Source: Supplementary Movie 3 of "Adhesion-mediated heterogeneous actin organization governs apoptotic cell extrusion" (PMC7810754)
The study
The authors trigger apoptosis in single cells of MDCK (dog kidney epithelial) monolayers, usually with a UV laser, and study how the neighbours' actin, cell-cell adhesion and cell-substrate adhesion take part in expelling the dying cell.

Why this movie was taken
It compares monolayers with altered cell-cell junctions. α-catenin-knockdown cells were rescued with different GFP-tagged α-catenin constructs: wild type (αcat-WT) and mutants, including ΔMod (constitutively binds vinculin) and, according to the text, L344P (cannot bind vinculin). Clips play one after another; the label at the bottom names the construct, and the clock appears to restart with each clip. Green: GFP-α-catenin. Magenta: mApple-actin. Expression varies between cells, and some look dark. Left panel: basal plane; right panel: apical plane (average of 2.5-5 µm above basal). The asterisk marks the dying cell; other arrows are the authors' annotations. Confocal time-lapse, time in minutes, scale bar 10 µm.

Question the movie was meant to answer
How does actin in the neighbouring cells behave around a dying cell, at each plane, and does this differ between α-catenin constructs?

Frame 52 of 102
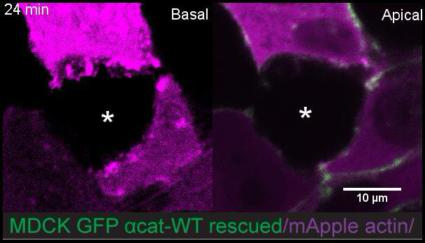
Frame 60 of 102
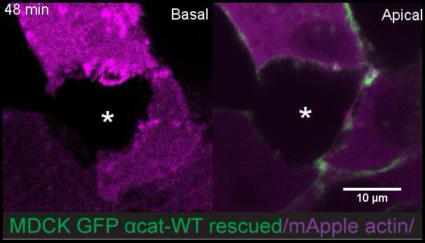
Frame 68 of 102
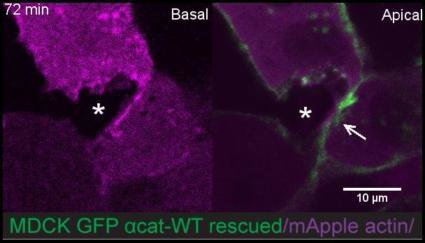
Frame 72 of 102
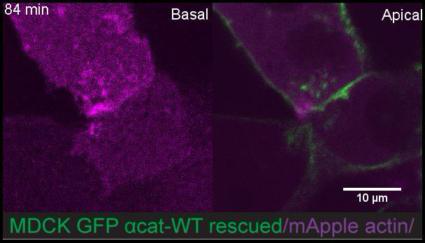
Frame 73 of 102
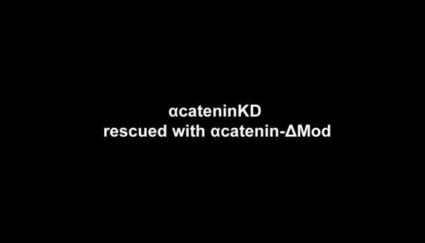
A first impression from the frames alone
Two neighbours thicken their edge actin together after almost an hour of slow crawling, and closure speeds up. Seen: until 57 min the basal edge is ragged and the apical outline barely shrinks. By 60-63 min actin thickens along both neighbours' basal edges, and the apical opening then shrinks quickly. The right neighbour's clumpy band becomes a thin, straight cable by 69-72 min, while the upper neighbour stays ragged. Inference: two cells switching together after a long lag suggests a shared trigger, such as a late apoptotic step, contraction or lift-off of the dying cell, or a calcium/RhoA pulse. A gradual build-up of crawling would not obviously produce this step. The dying cell is unlabelled, so its own part is unknown.

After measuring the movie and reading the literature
Neighbours of a dying cell tighten together, suddenly
After almost an hour of slow creeping, the cells around one dying kidney cell move inwards together within about one three-minute frame while actin rises along their edges; one of four other extrusions measured shows an equally sharp step, and the cause is untested.

What cannot be tested comes first: the dying cell is invisible in this clip, and no caspase, tension, calcium or RhoA signal was recorded. The reader's shared trigger therefore stays a guess.

What is seen is an uneven closure. In the wild-type rescue clip the apical opening widens from 184 to 253 µm² in 15 minutes, then shrinks at about 2 µm² per minute. It speeds up to 6 at 54-57 minutes, peaks at 15 at 57-60, and then runs at about 6 until 69 minutes. All three visible sides move in by 0.8-1.9 µm in the peak frame, and actin rises in a ring along the opening in both planes, more than in any of the other 22 intervals. The right neighbour's clumpy edge becomes a thin straight cable; the upper one stays ragged.

The actin does not switch on quite as cleanly as described. In the right neighbour, apical actin creeps up from 45 minutes, and the upper neighbour's basal edge brightens one frame after the right one's. Brightness changes and drift do not explain the step; a slight focus change is not fully excluded.

Does it repeat? ΔMod has a sharp ring-shaped actin gain and area fall at 12-15 minutes, but it had been shrinking from the start, and the fall is inflated by material entering the opening. Movie 1 has a two-frame basal surge at 33-39 minutes, after earlier surges. L344P is spread out and Movie 4 has no clear step. That is two of five measured extrusions, three if Movie 1 is counted.

The account I favour, a little under even odds, is a late contraction or detachment of the dying cell. A review describes relaxation, then hypercontractility, then RhoA activation in the neighbours facing it. The early widening fits, but occurs in only one of two clips measured. A cable that builds gradually to a threshold is nearly as plausible as any single rival. A travelling signal is suggested by distant edges brightening in Movie 1, but that is one of three extrusions checked.

The source paper reports lamellipodia before cables, and smooth averaged curves (Figs 1, 4, 5). It names a cable at 1:03 hours in Movie 4. I found no mention of an abrupt joint step in what I read. The staging is known; what may be new is only its abruptness and variable delay.

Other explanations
1) Shared travelling signal (calcium or other), about 0.2. For: in Movie 1, edges at the image border, away from the extrusion, gain actin at 33-39 min, peaking one frame after the perimeter (22.5% and 33% of pixels at 36-39; perimeter 43% at 33-36). Against: 1 of 3 extrusions checked; in WT and ΔMod the gain is a ring facing the dying cell. No reporter. Distant ruffling may be unrelated.
2) Gradual build-up of contractile cable that passes a threshold, or neighbours switching separately, about 0.25. For: right-neighbour apical ratio rises from 45 min, area loss speeds up at 54-57, upper and right basal ratios rise one frame apart. Against: all sides move most in the same interval, and area rate later falls back.
3) Focus shift, brightness change or missing acquisition time, about 0.1. Against: lasting inward motion in both planes, stable far structures, regular clock labels. For: flickering green vesicles; an unlogged pause cannot be tested from pixels.

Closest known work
PMC8789724 (opened, passages): nearest. Review of injured-cell relaxation, then hypercontractility, then RhoA in neighbours. Same: order and neighbour response. Different: the passages do not show a lag of about an hour or a one-frame joint inward step. Left as new: only that timing detail, in one WT clip and, without the lag, one ΔMod clip.
PMC7810754 (source, opened): same data; reports lamellipodia then cables, not the abrupt step.
Not opened, known only as references in PMC8789724: Kuipers et al. 2014 ('two-stage process driven first by dying cells and then by their neighbours') and Takeuchi et al. 2020 ('Calcium wave promotes cell extrusion'); searches did not return them. They may already contain this. PMC4309897: search hit only.

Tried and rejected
Went against the reading: acceleration begins at 54-57 min, apical actin of the right neighbour builds from 45 min, upper basal actin rises a frame later; ΔMod has no lag or widening and its one-frame area fall (93 to 34 µm²) is inflated by fuzzy material entering the opening; L344P spreads its gains over 3-18 min, Movie 4 shows no single clear step. Movie 1 has earlier surges at 12-15 min (11.7 MAD) and 18-21 min (8.0 MAD); all regions brighten at 15 min and dim at 18, so part of the first is exposure. Movie 1's apical area was not measured. No distant actin rise in WT.
Rejected: brightness change or whole-field drift as the cause. Ray values after 69 min in WT and after 24 min in ΔMod were not relied on (opening nears the asterisk); my earlier 60-75 min rate is therefore replaced by 60-69. Movie 1's top-right region was dropped because an arrow enters it. First registration script failed, rerun as a check.

